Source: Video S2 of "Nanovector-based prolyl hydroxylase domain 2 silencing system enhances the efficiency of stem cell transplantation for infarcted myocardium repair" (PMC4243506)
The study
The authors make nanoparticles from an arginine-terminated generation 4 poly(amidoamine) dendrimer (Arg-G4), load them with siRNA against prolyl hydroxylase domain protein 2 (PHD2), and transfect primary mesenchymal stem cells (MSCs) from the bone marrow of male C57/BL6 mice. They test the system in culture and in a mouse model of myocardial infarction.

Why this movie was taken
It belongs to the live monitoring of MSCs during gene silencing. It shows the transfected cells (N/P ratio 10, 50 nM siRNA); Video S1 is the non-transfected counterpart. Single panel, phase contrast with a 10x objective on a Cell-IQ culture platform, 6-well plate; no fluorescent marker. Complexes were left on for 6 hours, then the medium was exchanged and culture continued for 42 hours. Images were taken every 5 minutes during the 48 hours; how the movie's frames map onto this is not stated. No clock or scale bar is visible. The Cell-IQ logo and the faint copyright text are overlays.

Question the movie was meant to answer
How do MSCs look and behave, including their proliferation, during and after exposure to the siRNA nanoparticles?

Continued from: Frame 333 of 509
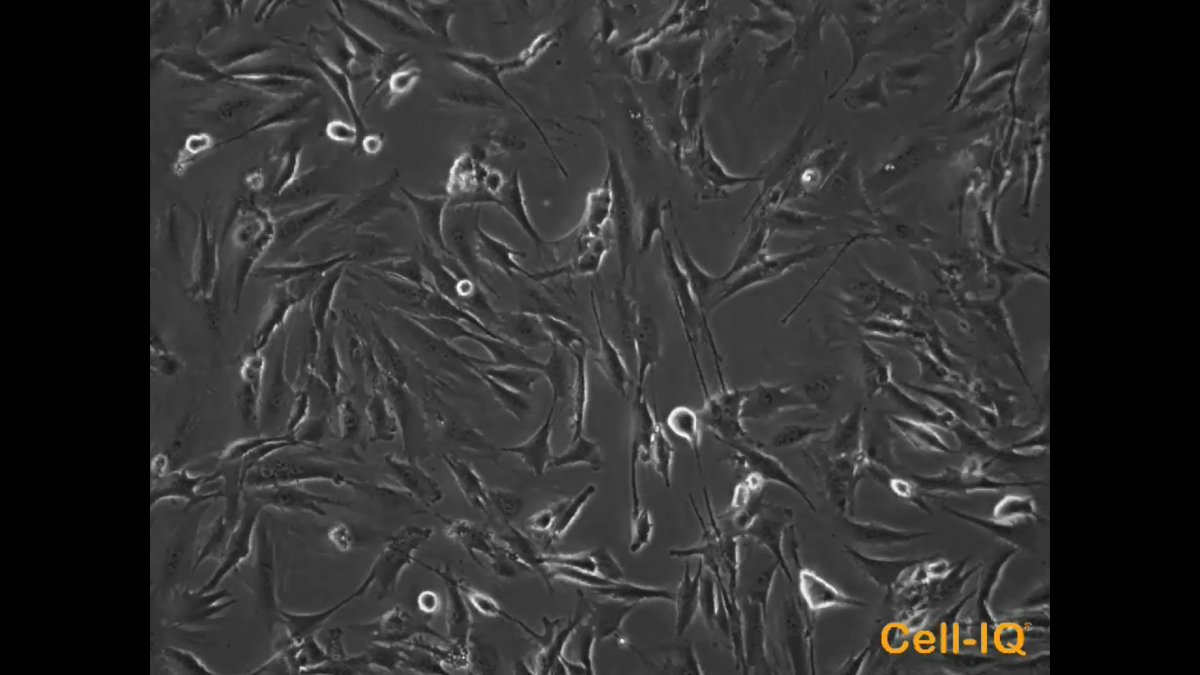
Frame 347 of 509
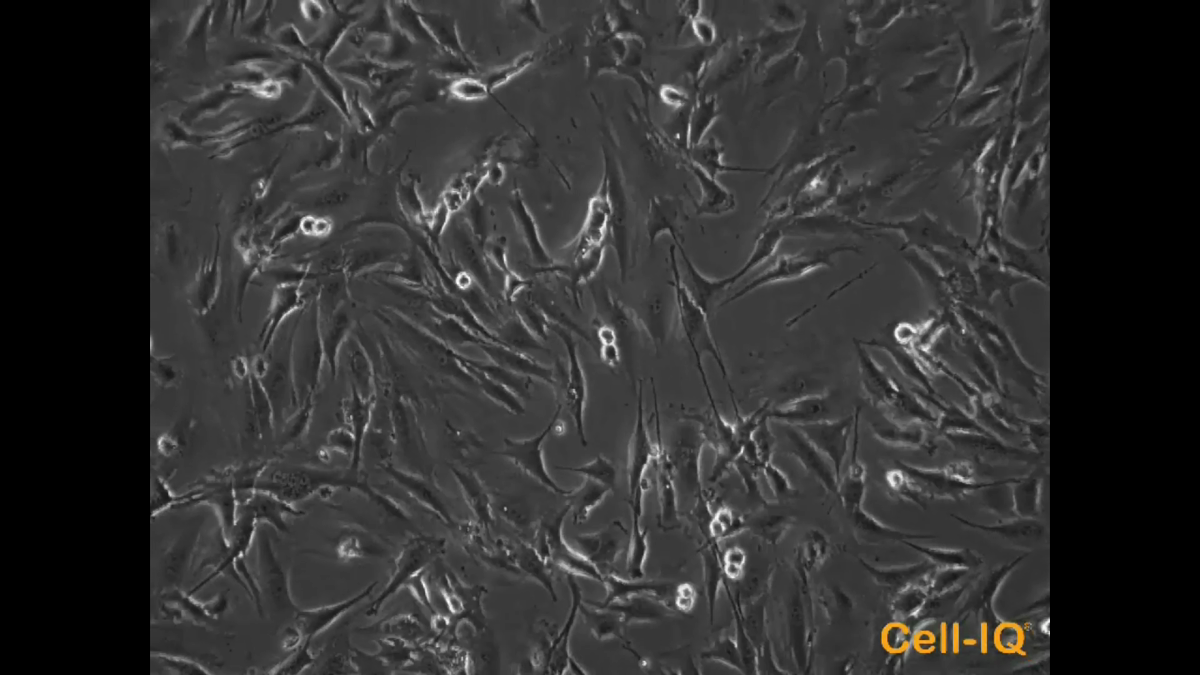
The MSCs are dividing at a high rate, and the broad cells I thought might be detaching were mostly preparing for mitosis. The central teardrop closed into a sphere, split, and its daughters had respread by the end. The oval cell near the right edge did the same, while the bright wedge flattened quickly without a clearly resolved division. Left of centre, another sphere elongated before pinching into two and respreading, as expected of anaphase and cytokinesis. Several new tight pairs lie below and beside the central array.

At the right of the bare gap, a flat cell pulled in its ragged edges and is now a ball with branched tails, its outcome open. In the gap, a thin process has broken into a row of beads, probably a stranded retraction fibre.

The upper-left clump stretched into a beaded, elongated array, so calling it lastingly damaged was too firm. The lobed column beside it stays unspread, and the two small spheres remain round, further favouring arrest or death.

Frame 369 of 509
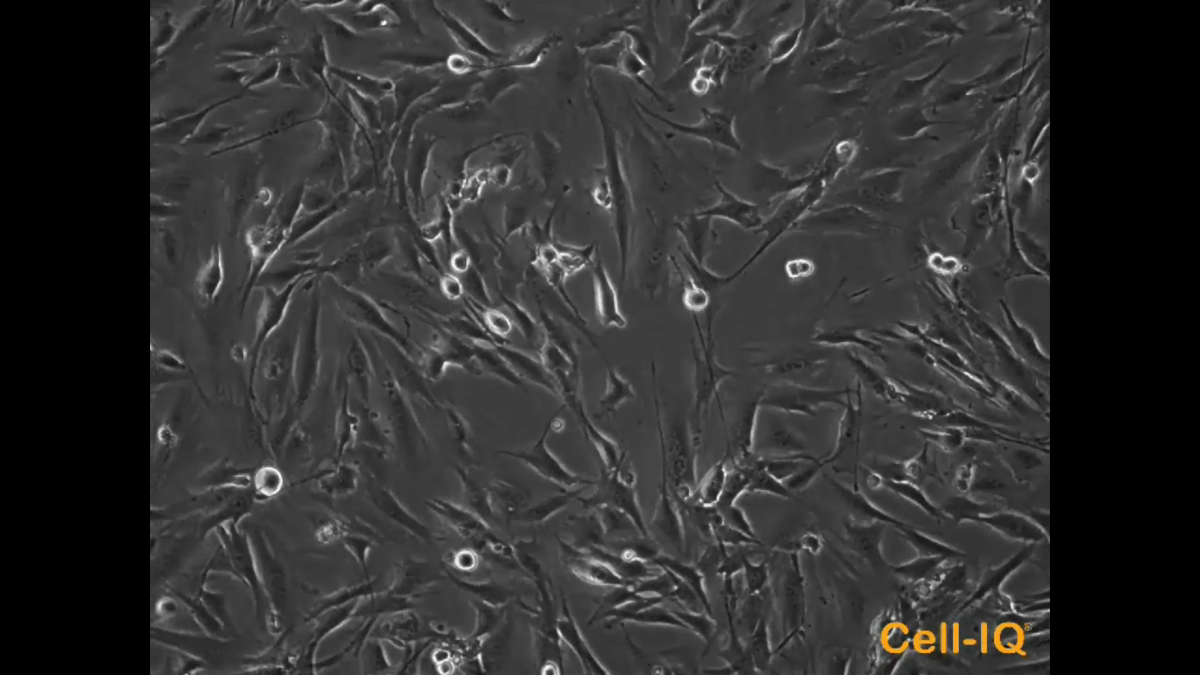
The MSCs keep dividing, and even cells from the lobed column turn out to be viable. That column came apart over the interval: one body rounded up, formed a tight pair, then lost its roundness within a spiky cluster, and a spindle now lies just below. My note called the column unspread, which now looks too pessimistic, although a lobed remnant stays beside the long sheet.

At the upper left, an oval cell split and respread quickly, and the pairs below the centre flattened too. In the bare gap a sphere divided, but its daughters have not spread yet; a second pair formed at the gap's right edge. The ball with branched tails flattened without a clear division.

At the lower left, a long, granular, flat cell held its spread, then abruptly withdrew into an unusually large sphere. It is probably entering mitosis, perhaps with extra DNA content, but could be detaching. The small sphere left of centre remains round, still favouring arrest or death.

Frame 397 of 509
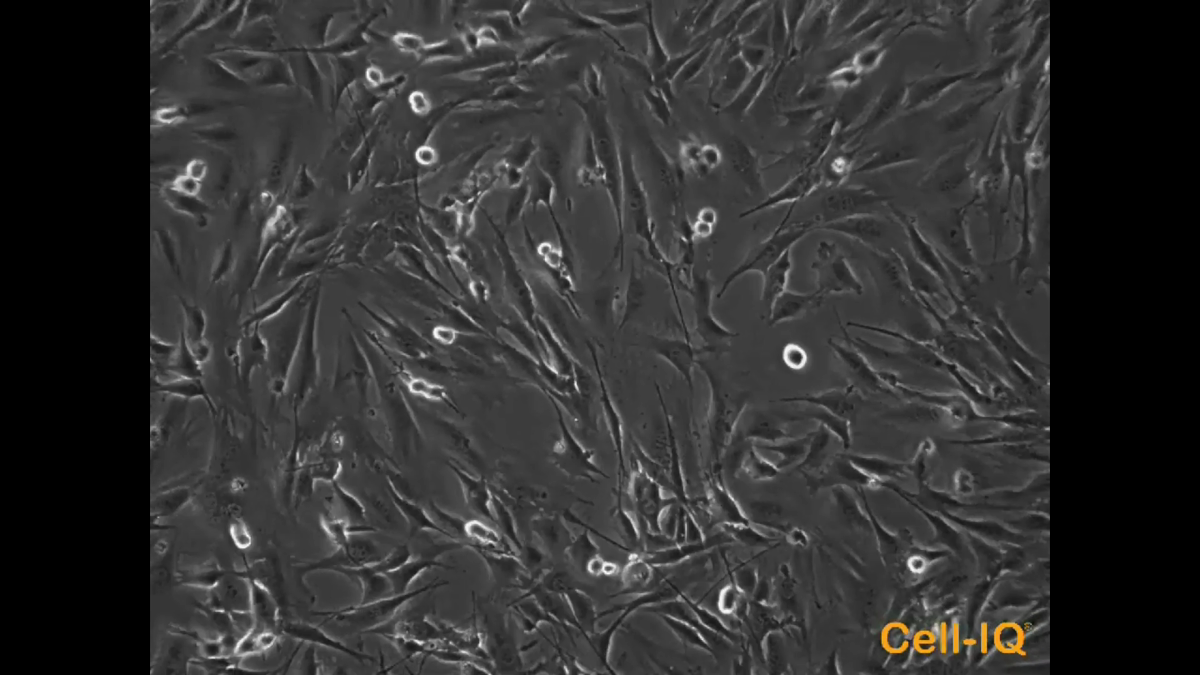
The MSCs keep dividing, and their daughters are spreading into the bare substrate. Below the gap's left edge, an attached spindle withdrew into a tight pair, then flattened into thin, angular cells; another sphere near the lower centre re-elongated just as quickly. The unspread pair in the gap first closed up into what looked like one sphere, then spread with two dark centres, so one daughter may have slid over the other, or the cleavage furrow may have regressed to leave a binucleate cell. Broad arms from attached neighbours now bridge plastic that was open, so adhesion and protrusion recover well after division.

The large lower-left sphere did not simply detach: it cleaved into three lobes, probably a multipolar division. One lobe dimmed and appears to have flattened, while the other two stayed rounded as a linked pair, so recovery is only partial.

The long-lived small sphere left of centre has gone from its place among freshly divided cells, by respreading or loss. Among the lower spindles, one cell swelled into a pale, balloon-like sphere holding an inner body and has stayed so, probably through lost volume control, though one cell engulfed by another could look similar. A round body at the upper-right spindle persists, favouring arrest or death. A new sphere in the gap and several fresh pairs are undecided.

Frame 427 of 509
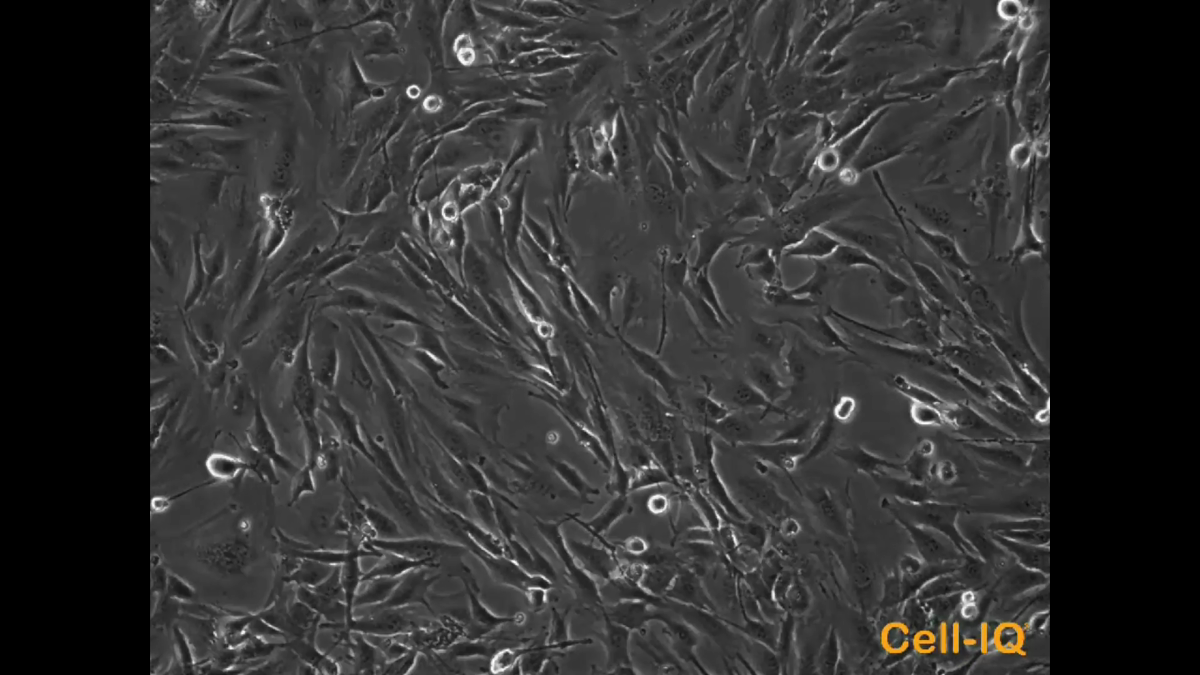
The MSCs keep multiplying and are closing their open plastic with aligned spindles. The gap sphere divided and its daughters flattened. Just to its left another cell rounded, formed a pair and is now small attached cells, and one beside the left spindles went from ball to pair to flat daughters just as fast. In the lower left, two tailed spheres appeared one above the other, became a chain of smaller linked bodies and then drew out into spindles, probably two neighbouring mitoses. Contact guidance between crowded neighbours probably packs these cells into parallel streams.

Cell fate is uneven, though. Near the upper left, a bright cell split into two small spheres that stayed round through most of the interval, long after others had respread, suggesting failed reattachment or death. The body at the upper-right spindle also persists. At the lower left, an exceptionally broad, thin cell with a granular centre stayed spread without dividing. It lies close to where the three-lobed division took place and could be one of its products, but it was not followed without a gap; it could be senescent or polyploid, and phase contrast cannot say. Fresh spheres remain undecided.

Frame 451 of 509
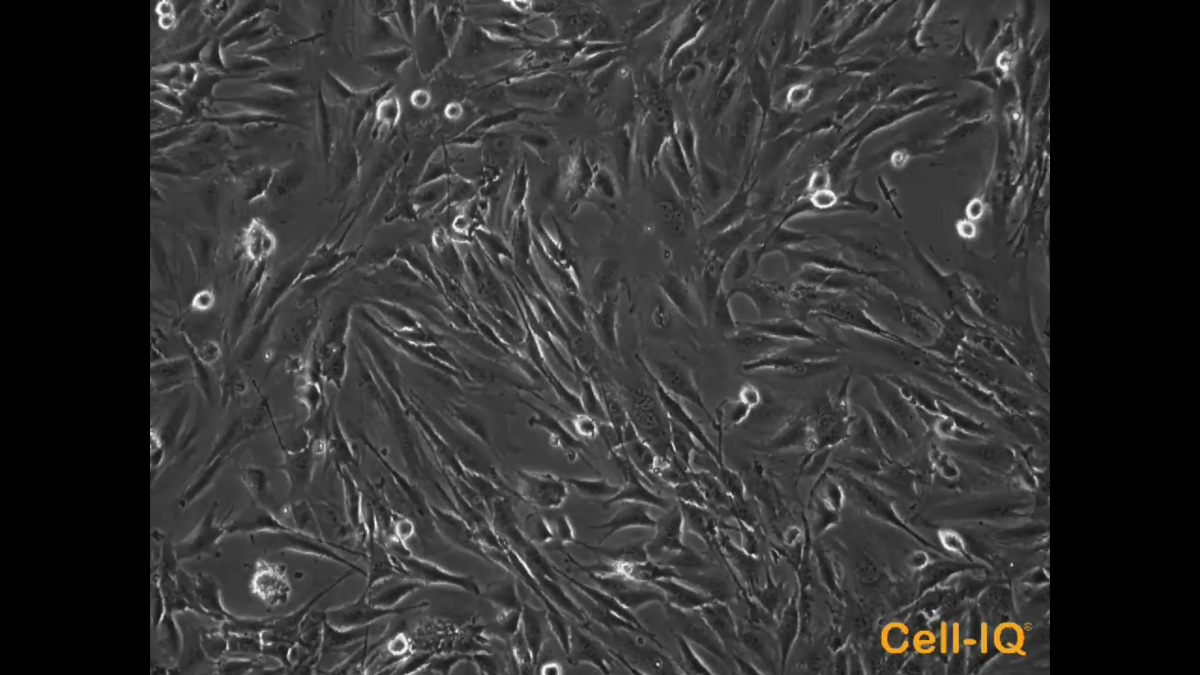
The MSCs keep passing through complete mitoses, although the crowded sheet is also losing individual cells. Right of centre, a bright-edged spindle rounded, split and was flat again well within the interval; a sphere near the upper-right gap did the same, its daughters drawing out into spindles. A neighbouring cell also became a pair, and one daughter already looks less round. In that gap, a broad flat cell held its spread for most of the interval, then abruptly gave way to a sphere and a tight pair, baring the plastic it covered: adhesion release is fast even in wide cells.

The exceptionally broad lower-left cell also retracted suddenly, so its non-dividing, spread state was not stable. It is now a ragged, lobed mass, probably blebbing, which leans toward apoptosis, though a disordered mitosis is possible. A similar ragged clump persists at the upper left. The two small spheres there have moved apart without spreading, strengthening the case for failed reattachment or death.

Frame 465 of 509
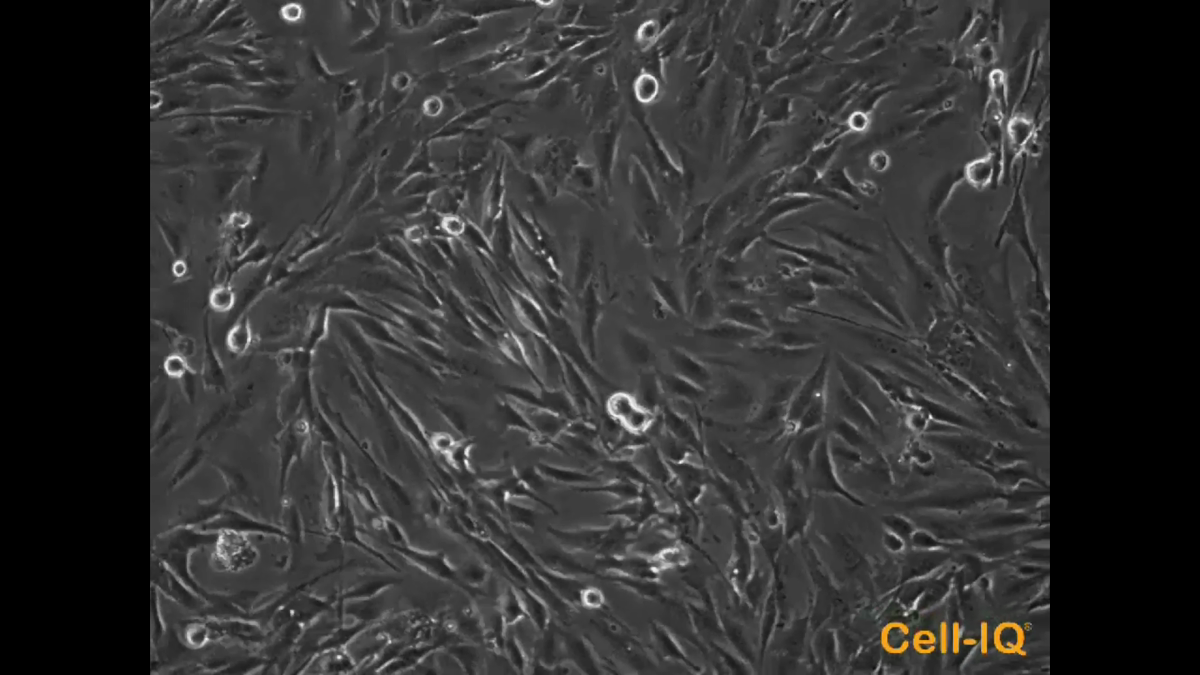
The MSCs keep dividing inside the crowded sheet, and even very broad cells complete the cycle. The wide, granular-centred cell beside the central spindles pulled in its ragged margins, became a large sphere and is now pinching into two lobes, probably cytokinesis; whether the daughters respread is open. To its lower left, a smaller granular cell rounded, split and was flat again within the interval, as was a pair among the nearby spindles. The pair in the upper-right gap had also lost its roundness early on, probably by respreading. Such rapid turnover means many cells still rebuild adhesions normally.

Losses persist. The ragged lower-left mass has dulled and stayed compact, which favours death over disordered mitosis. Of the two small upper-left spheres, neither spread and one dimmed, perhaps through membrane failure. Near the left edge, a sphere became two-lobed and then left one round body about half the size of the pair, which has kept its size since; probably one daughter has respread ahead of its sister, because a fragmenting cell would be expected to keep shrinking or blebbing.

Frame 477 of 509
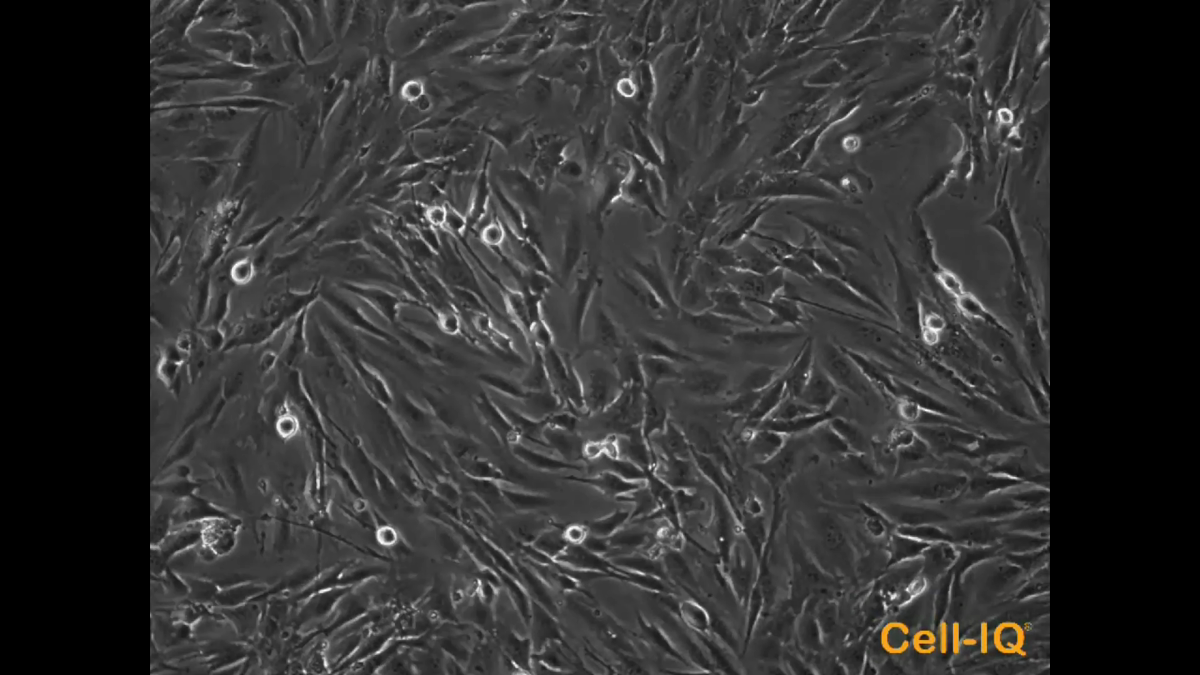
The MSCs complete a burst of divisions, and the large cell caught pinching beside the central spindles did finish: its two lobes separated, then flattened one after the other into broad, attached cells. Just below, a neighbour rounded up and is now a tight pair. At the lower end of the spindle array, two spheres became pairs and flattened in turn, and near the array's centre another pair is already drawing out into spindles, so cytokinesis and renewed adhesion remain fast in crowded conditions. At the lower edge of the upper-right gap, a flat, granular cell pulled in its margins and pairs now lie there, probably more mitoses.

Damage persists alongside. The ragged lower-left mass is still compact and granular, further favouring death, while two small spheres beside the gap stayed round. At the left edge, the late round daughter kept its size and then suddenly lost its round outline, by respreading, lysis or detachment. Several new spheres are undecided.

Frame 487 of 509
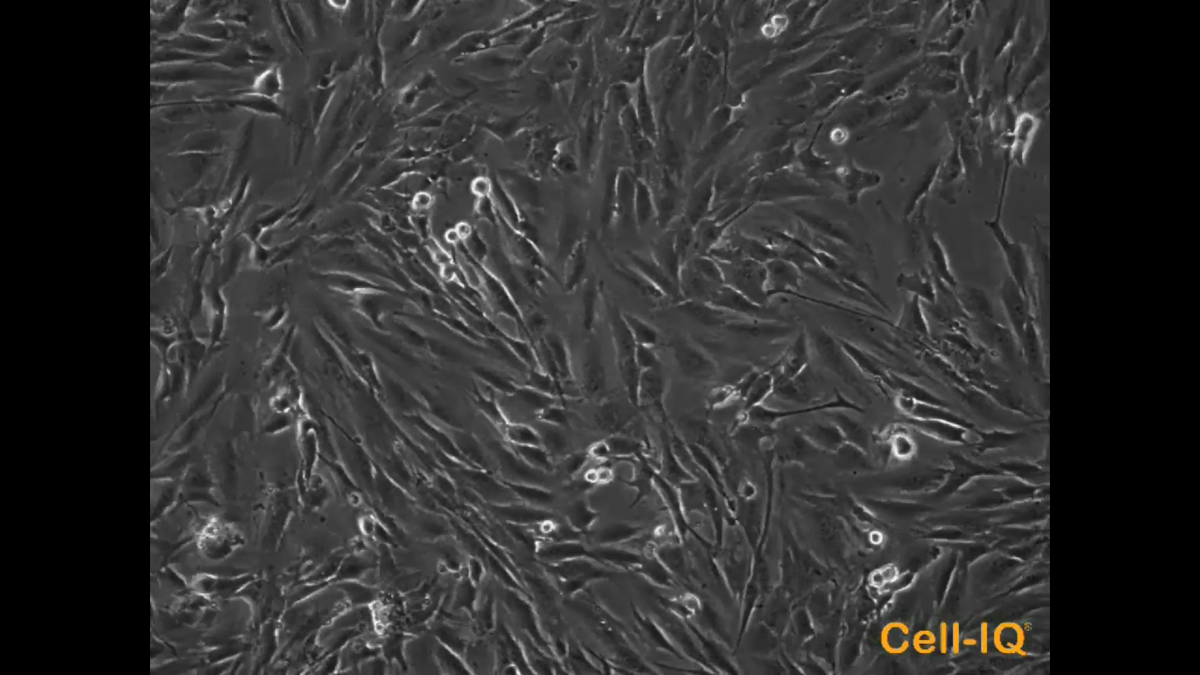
The MSCs are carrying a cluster of divisions to completion, resolving several spheres I had left undecided. Near the left edge, one sphere became a pair and then rejoined the attached cells; a neighbour below it followed, and a third reached the pair stage but is only now losing its roundness. Among the central spindles, a sphere lengthened into an oval before pinching into two, as expected of anaphase and cytokinesis, while cells just below are freshly rounded. The pairs beside the upper-right gap flattened early, and angular cells now reach into that space, so daughters still rebuild adhesions in a crowded sheet.

Other cells are lost. Near the lower left edge, a sphere held its shape for most of the interval, then abruptly gave way to a granular, lobed clump, probably apoptotic blebbing. The older ragged mass above it never respread. Below the centre, a sphere has become smaller; it could be shrinking toward death, or be one daughter whose sister has respread. In the gap, one small sphere remains round.

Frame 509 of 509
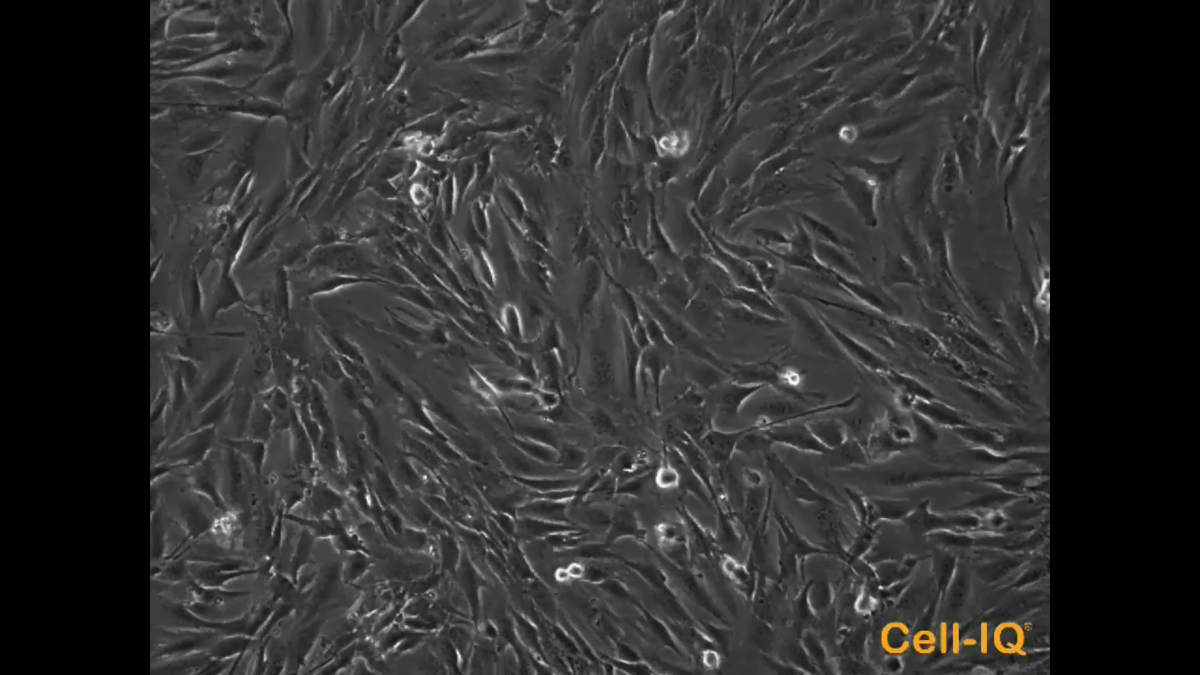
The MSCs end the recording still proliferating, in a nearly continuous sheet of aligned spindles. Among the central spindles one cell rounded abruptly, divided, and its daughters elongated and moved apart along their neighbours' axis, so they rebuilt adhesions and regained polarity, probably by contact guidance. A second pair just below flattened even faster, and the earlier pairs below the centre also respread. Near the lower centre a fresh sphere has just split.

Losses persist at the level of single cells. On the right, a large sphere became lobed, then a dull granular clump, probably apoptosis. The old lower-left mass and the small sphere in the upper-right gap never spread. At the top of the spindle array, one sphere stayed round while its neighbours divided; a newly rounded cell nearer the upper centre is now lobed, its outcome open.

Transfected MSCs thus remain adherent, motile and mitotic overall, without population-wide collapse. Whether the nanoparticles alter division or death needs the non-transfected control, and PHD2 knockdown needs a molecular assay.

